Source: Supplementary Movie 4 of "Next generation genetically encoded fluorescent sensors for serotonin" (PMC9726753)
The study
The authors build genetically encoded sensors for serotonin (5-HT) by replacing the third intracellular loop of the human 5-HT1A receptor with circularly permuted GFP. They make variants intended to differ in affinity for serotonin and test them in cultured cells, brain slices and mice.

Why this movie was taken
It is part of a set testing one variant, which carries a mutation in the serotonin binding pocket (D116N), at different serotonin doses. The cells are transfected human embryonic kidney (HEK) cells; green is the fluorescence of the sensor itself. Serotonin (200 µM) is applied once during the movie, and the label "5-HT" in the frame indicates the application. Single panel. The supplement gives 1 frame per second, played in fast forward, but its stated real duration (5 s) does not fit the 115 frames, so the total time is uncertain. No clock is printed. Scale bar 10 µm.

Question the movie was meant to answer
Does the green fluorescence of cells carrying this sensor variant change when 200 µM serotonin is applied, and if so how, where in the cells and how soon?

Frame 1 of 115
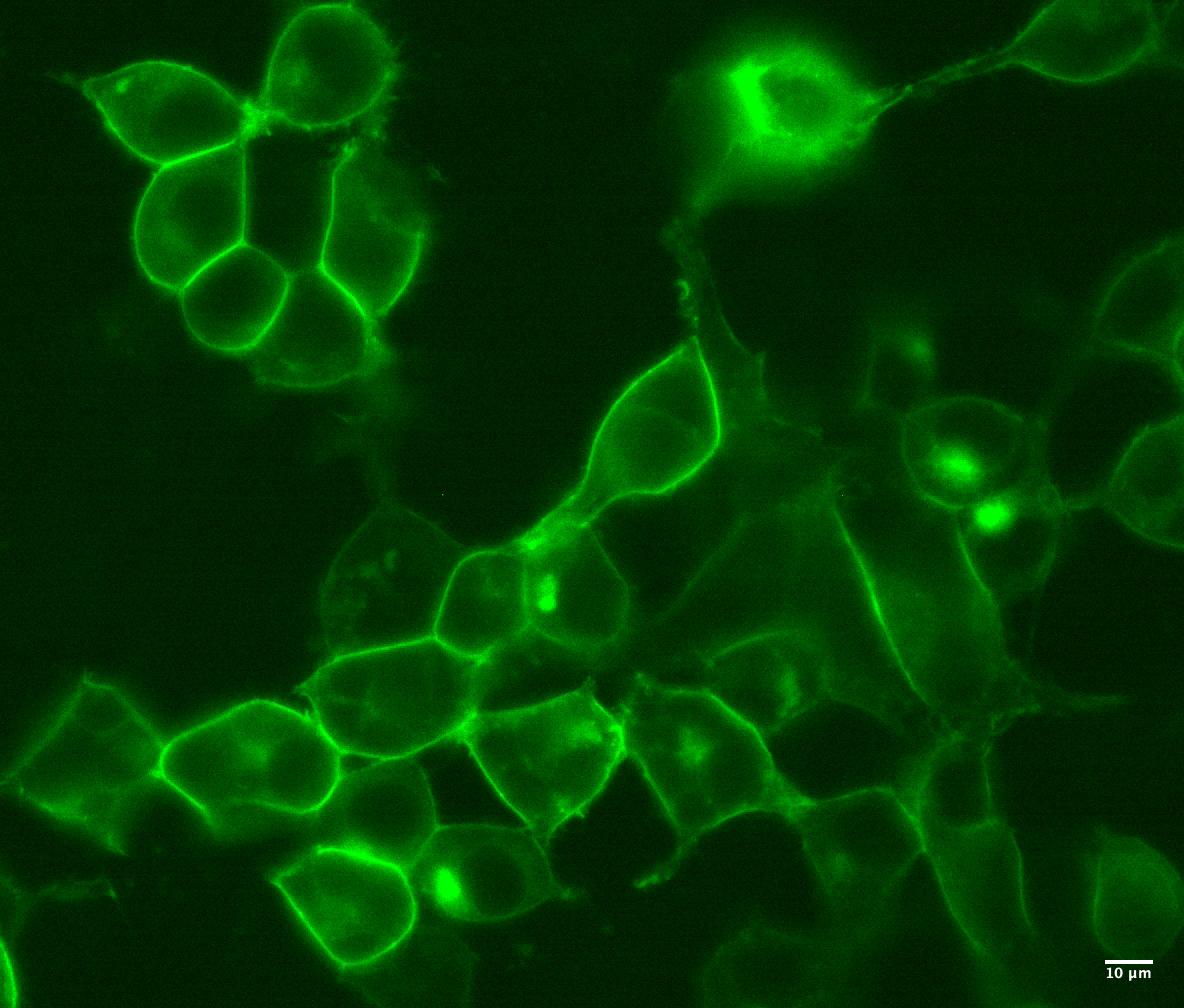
These HEK cells have been made to build a serotonin sensor: the human 5-HT1A receptor with circularly permuted GFP in place of its third intracellular loop. In the working design, serotonin enters a pocket open to the outside of the cell, the transmembrane helices shift, and that movement changes the surroundings of the GFP chromophore and so its brightness. This variant carries D116N. In aminergic receptors the aspartate at this position normally forms a salt bridge with the charged amine of the ligand; asparagine lacks that charge, so binding should be much weaker. The 200 µM dose asks whether any response survives.

No serotonin label is shown yet, so this is the resting state. The sensor already fluoresces without added ligand, and much of it has reached the plasma membrane, tracing thin cell outlines and brighter contacts where two membranes may both contribute. Nuclei are dark. Several cells also hold compact bright masses beside the nucleus, probably sensor in the Golgi or accumulated during trafficking. Expression varies widely between neighbours, as expected after transfection, so each cell must be compared with its own baseline. Serotonin crosses membranes poorly, so a true binding response should appear first at the surface, with the internal pools lagging or unchanged.

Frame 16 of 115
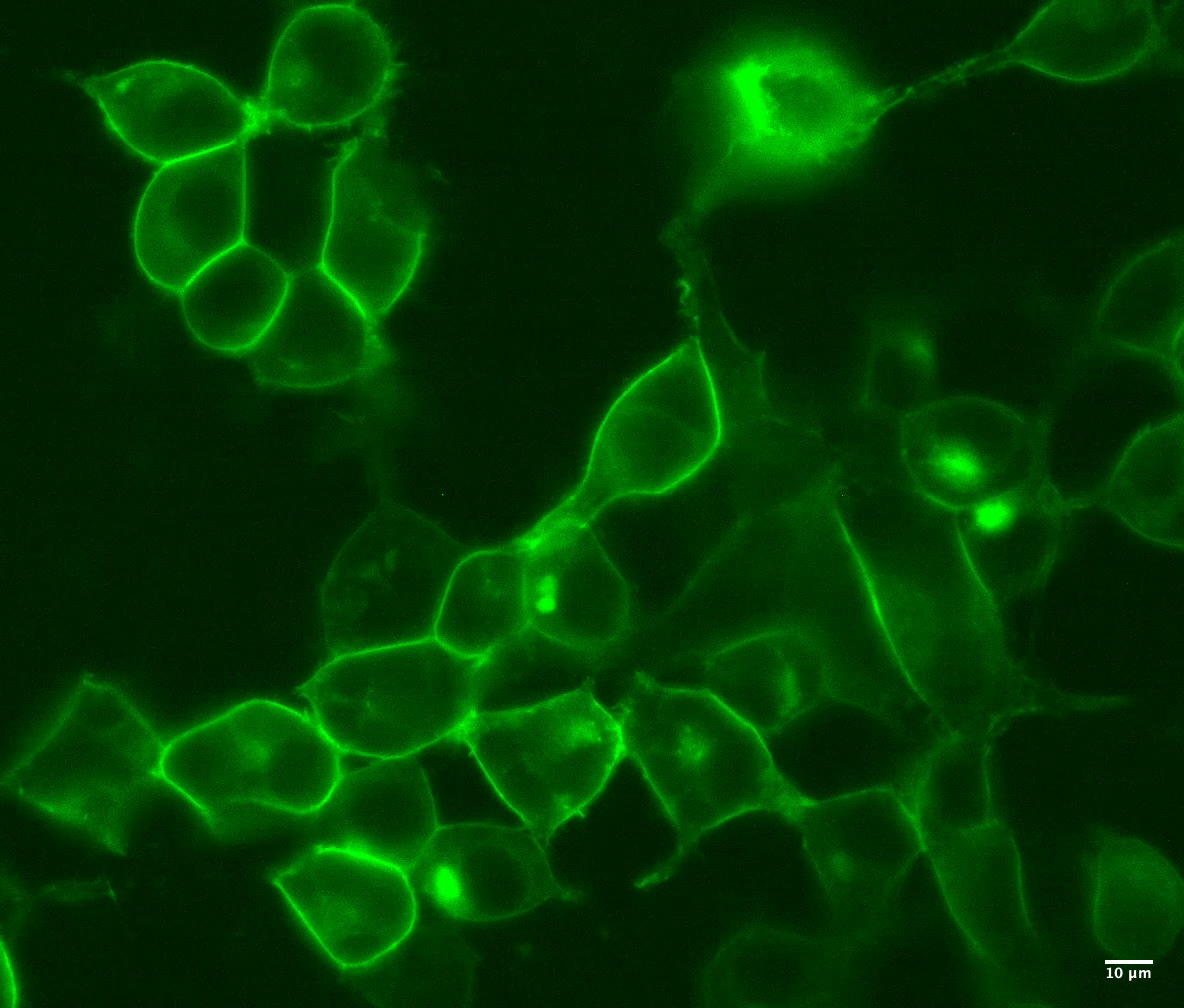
The sensor is still at rest: no serotonin label has appeared, and the cells hold a steady baseline through these 15 frames. Membrane outlines, cell-cell contacts and the compact masses beside the nuclei keep nearly the same brightness and pattern. The faintest signal, in the thin, flat cells, looks slightly weaker if anything, which would fit mild bleaching of the circularly permuted GFP rather than a change in receptor state.

This steadiness is a useful control. The receptor-GFP population is probably settled in its ligand-free conformations, and the fluorescence shows no spontaneous rise. No net movement of sensor between the internal pools and the surface is visible, so delivery and retrieval are either balanced or too slow to register here. A later synchronous brightening of membranes across many cells would therefore stand out from this baseline, whereas a slow, uniform decline would be hard to separate from bleaching.

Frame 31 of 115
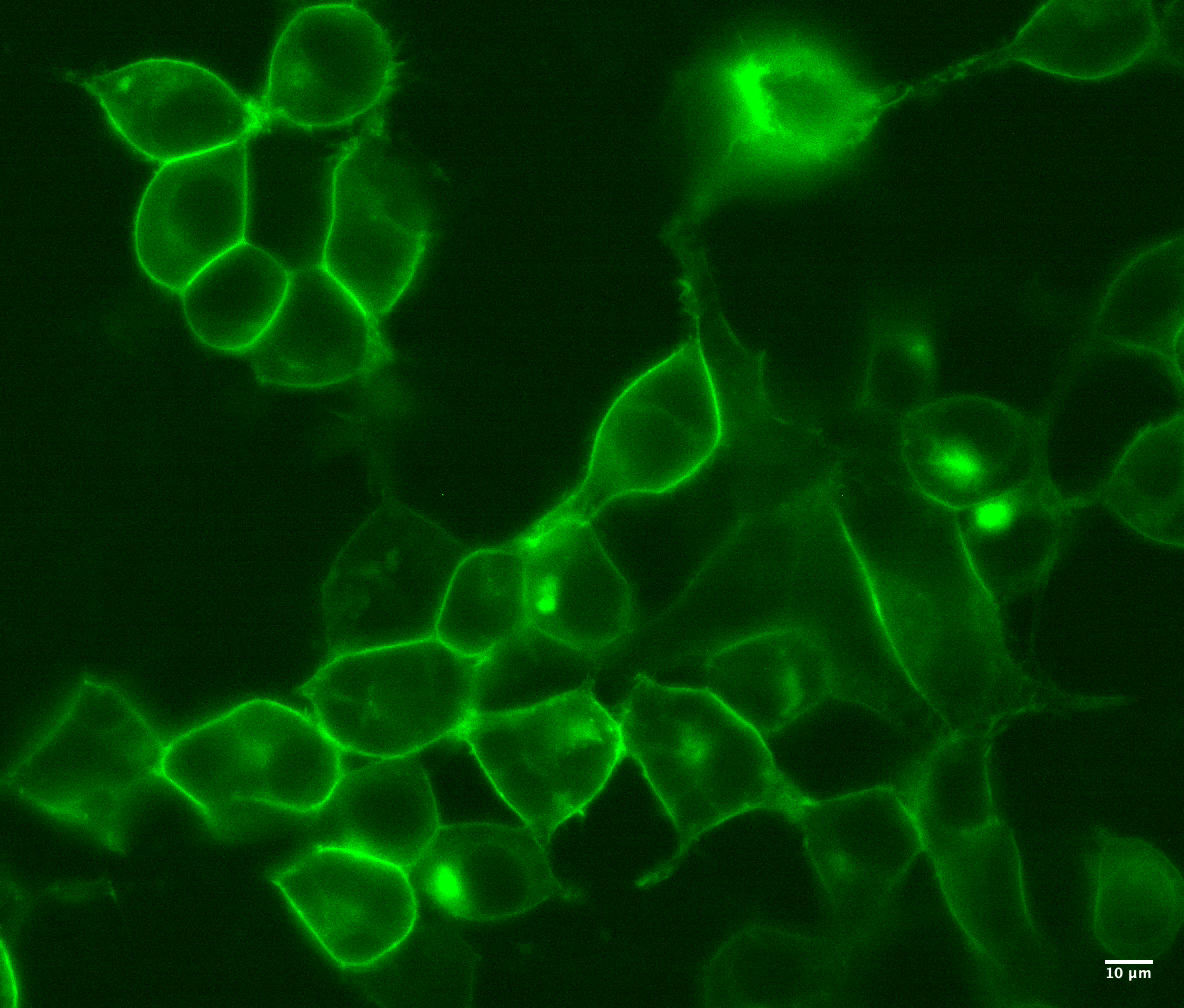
The sensor population is still in its resting state. No serotonin label has appeared, and neither the membrane outlines nor the cell-cell contacts brighten in step across the cells, so the receptors are probably still in their ligand-free conformations. The slight dimming suspected earlier continues as a slow drift: surface sensor loses about 3% over this interval, roughly 0.2% per frame. Such a gradual loss without any step fits mild bleaching better than a change in receptor state.

The internal pools also stay in place. The compact masses beside the nuclei neither empty toward the surface nor grow, although the paired mass in one cell of the central chain changes shape slightly, as would be expected if these are living Golgi or trafficking compartments being remodelled. Such local rearrangement would not report serotonin binding, which should instead alter surface fluorescence in many cells at once. The slow baseline drift sets the yardstick: a real response must be much steeper than this.

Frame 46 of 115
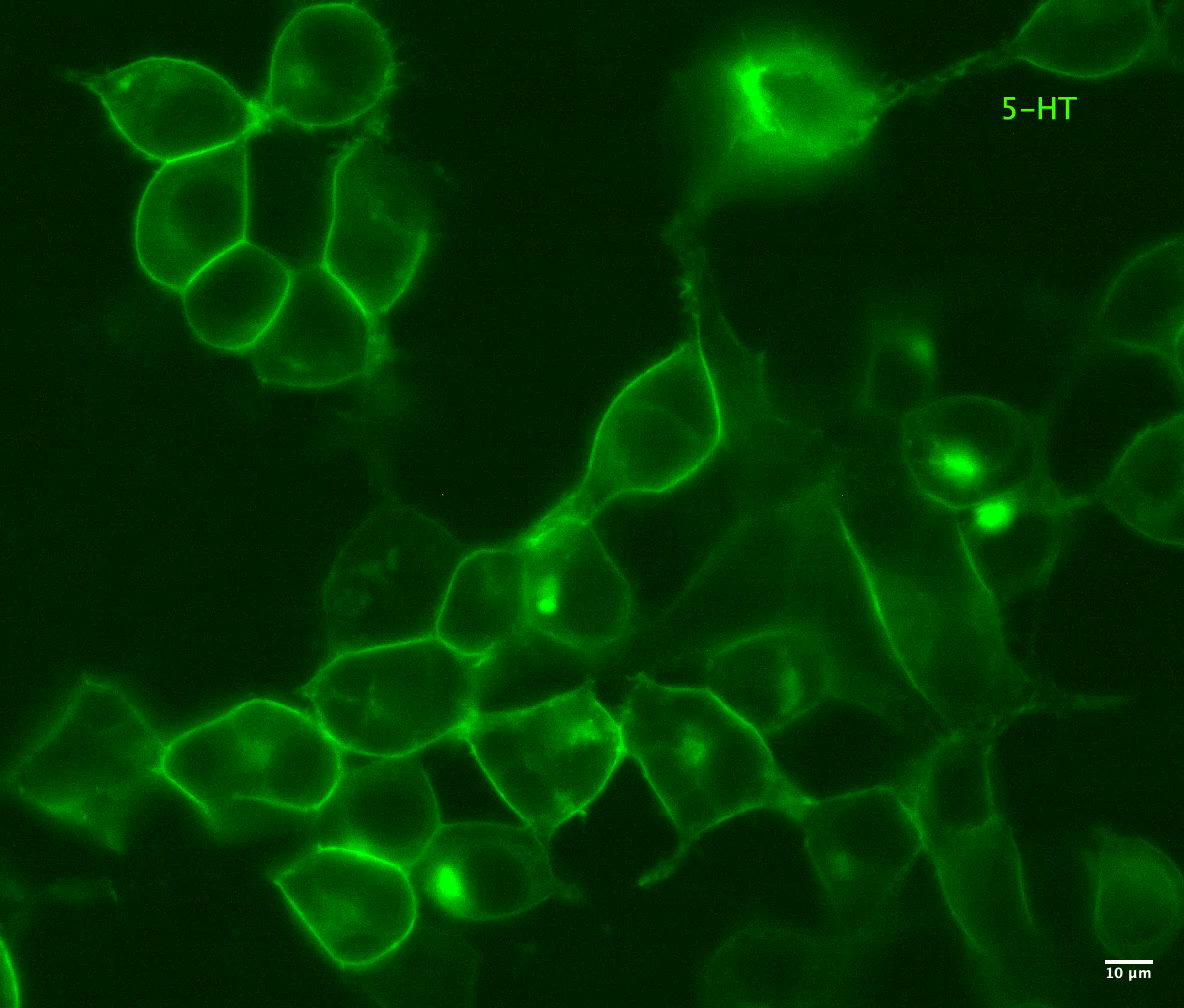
Serotonin has now been applied, and the surface sensor has begun to dim. The label appears at frame 40; membrane outlines and contacts turn downward together at about frames 42 to 43 and are already about 15% below their pre-label level by frame 46. The ring, the central chain, the spindle-shaped cell and the thin cells at the edge of the field all start within a frame or so of each other. The fall has reached about 5% per frame, some 25 times steeper than the baseline drift, so bleaching cannot explain it.

The direction is a loss. Many GPCR-based sensors with circularly permuted GFP brighten on binding [PMC7672611], but this sensor family, sDarken, is reported to lose fluorescence with serotonin. Binding from the bath probably shifts the helices and leaves the chromophore less fluorescent. An unsaturated perinuclear pool in one chain cell has not dimmed, as expected if serotonin has reached only the surface. D116N has therefore not abolished the response at 200 µM. The two to three frames between label and onset, and the synchrony across cells, suggest that delivery of serotonin sets the timing.

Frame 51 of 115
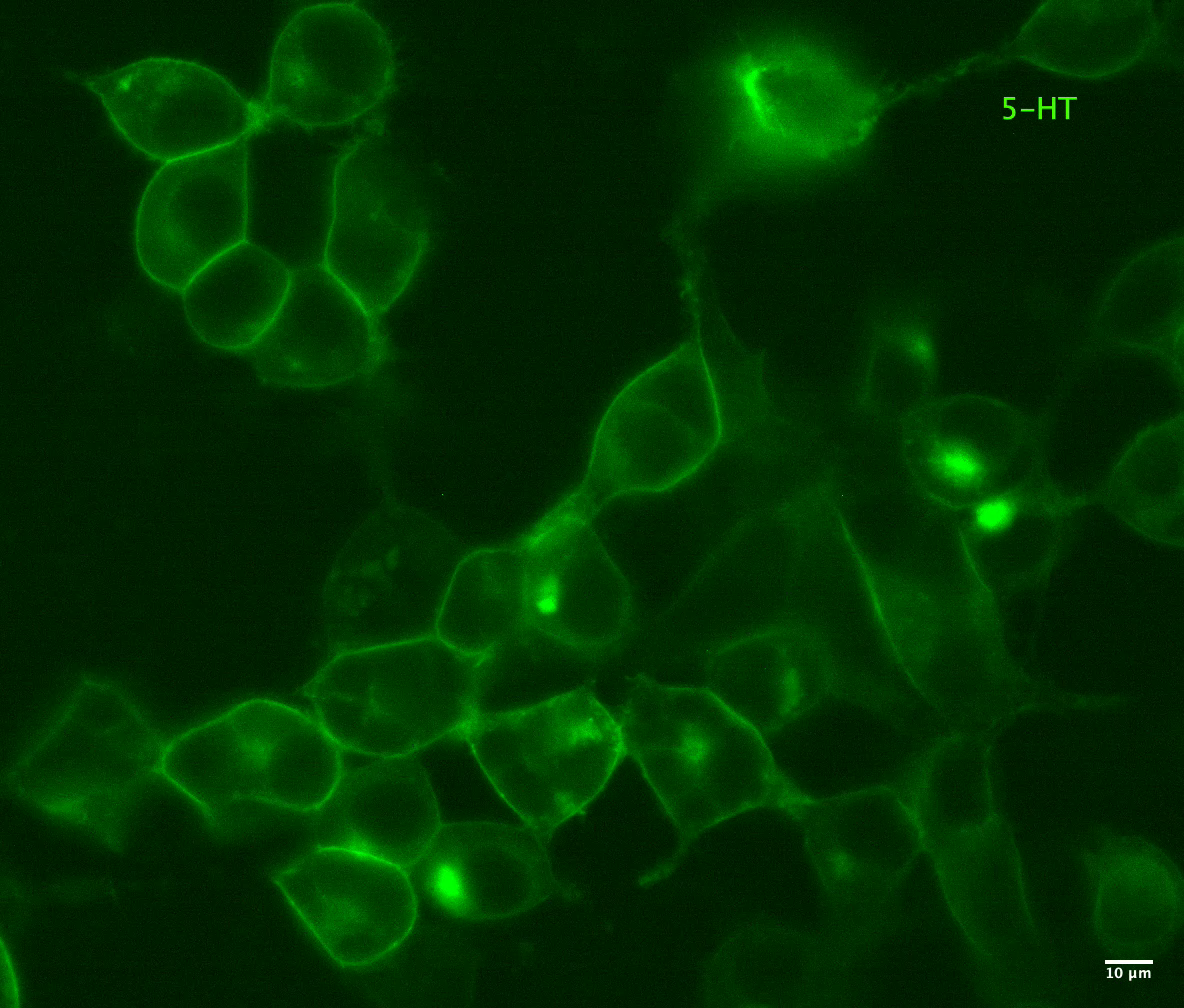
The serotonin response is now at its steepest. Surface sensor drops from about 85% to 63% of its pre-label level over these five frames, at a nearly constant 4 to 5% per frame, in the ring, along the central chain and in the thin, flat cells alike. Cells this far apart falling together point to a common cause in the bath rather than to events within single cells.

The compact pools beside the nuclei stay nearly as bright. The brightest are saturated, which could hide a small loss, but an unsaturated perinuclear pool in one chain cell keeps about 97% of its brightness. Bleaching should affect both pools, and the outlines stay sharp, which argues against a focus shift. The simplest reading is that serotonin occupies receptors facing the bath, while internal sensor remains shielded. If so, D116N weakens binding but 200 µM still occupies many receptors. Receptor internalisation is an unlikely cause of the loss: it usually takes minutes, and no intracellular spots accumulate to match the vanished surface signal.

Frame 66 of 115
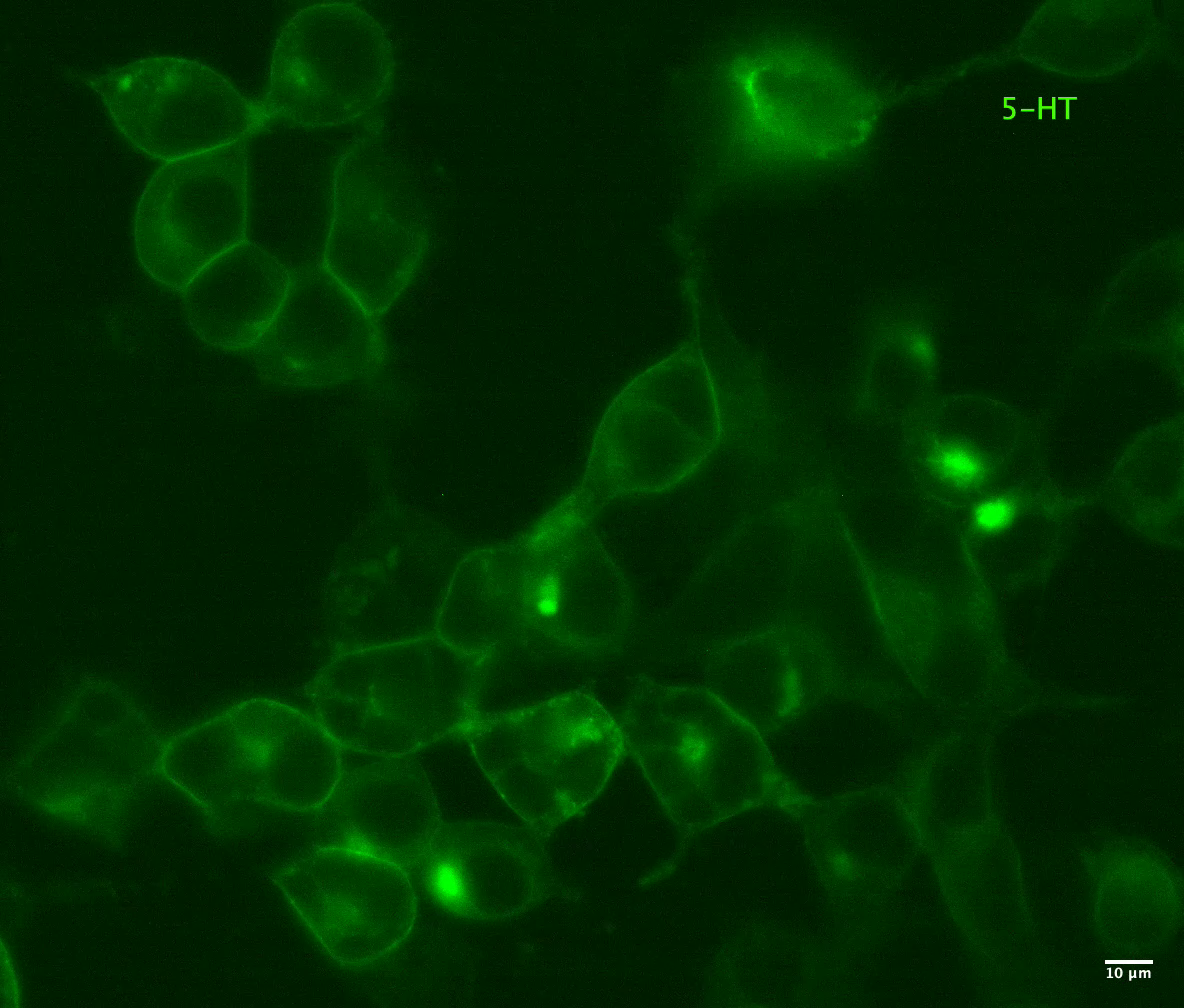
The serotonin response deepens and then levels off, as expected if receptor occupancy is approaching a steady state. Surface sensor falls from about 63% to 45% of its pre-label level, most of it by about frame 56 to 61, across both the ring of cells and the central chain, and then changes little. With weakened binding, D116N receptors probably exchange serotonin quickly, so the pace may reflect mixing in the bath more than binding itself.

The compact perinuclear masses largely hold their brightness and position, while the bright edge of the rounded cell, probably folded surface membrane, clearly fades. This strengthens the case for selective dimming of sensor exposed to serotonin over general bleaching. As the smooth outline dims, small puncta become distinct along the contact edge of one central-chain cell. The edge was already uneven there, so they are probably folds or clusters unmasked by the fading membrane rather than newly internalised receptor.

The outlines remain visible. The bound sensor may keep some fluorescence, or some receptors may remain unoccupied at 200 µM; one dose cannot separate these. Nor does the signal recover, consistent with serotonin still being present.

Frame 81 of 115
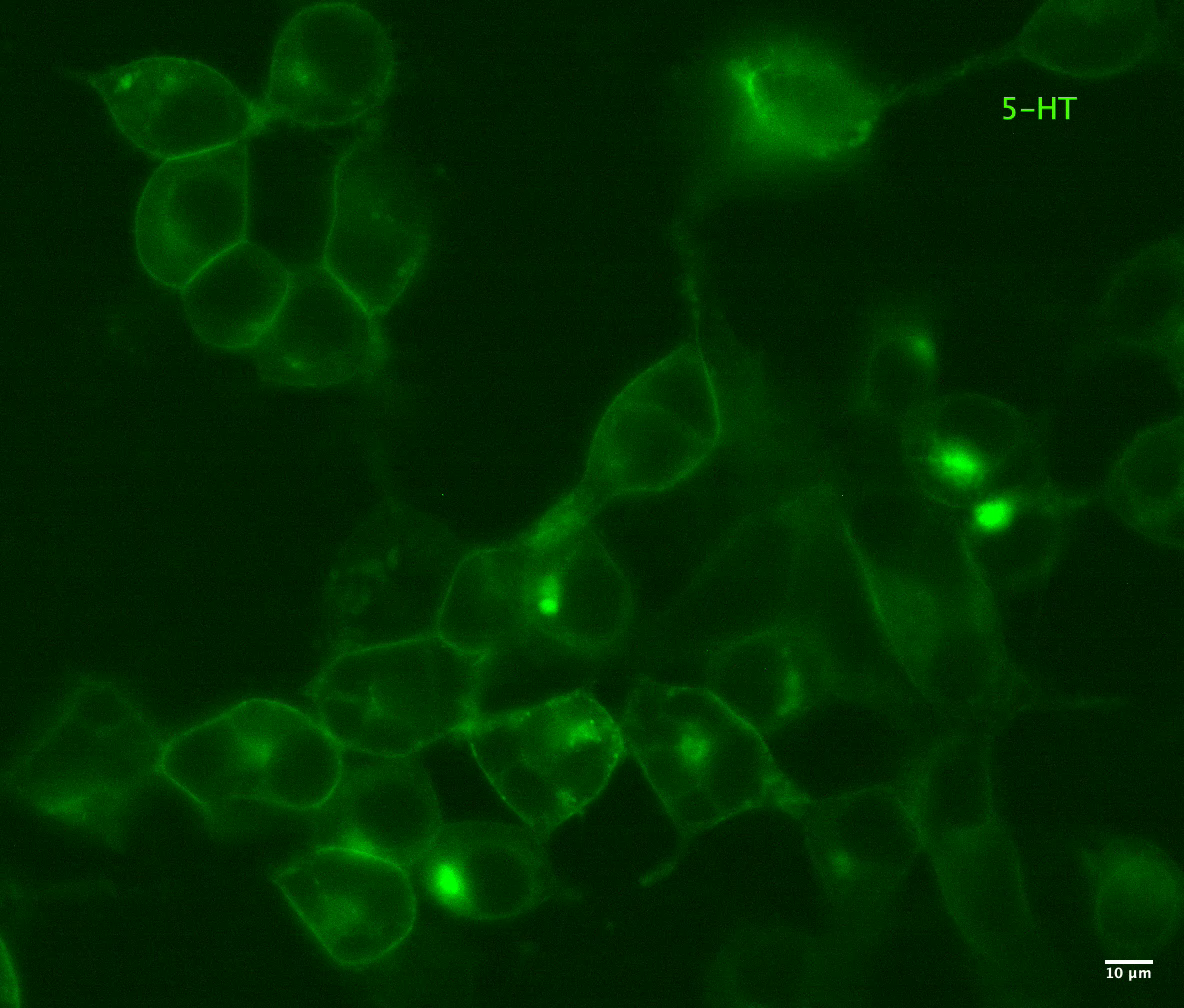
The sensor holds its serotonin-bound plateau: membrane outlines and contacts stay dim across the ring and central chain, with no recovery. Surface signal slips only from about 45% to 43% of its pre-label level. Most of that matches the proportional drift seen before serotonin, so bleaching probably continues slowly beneath a nearly steady occupancy. D116N receptors are then binding and releasing serotonin at balanced rates while the ligand remains in the bath. The perinuclear pools remain bright, as expected if serotonin has not reached them.

In one cell of the central chain, the puncta along the contact edge become crisper, and one brightens against its surroundings, while its neighbour keeps a smooth outline. These could be membrane folds, receptor clusters or early endocytic sites, but the rounded cell's edge softens over the same interval, so a small focus shift may contribute. The puncta do not visibly move inward. Dopamine sensors with circularly permuted GFP in the same receptor loop showed no arrestin-driven internalisation in tests [PMC7672611], so strong serotonin-driven uptake would be unexpected here.

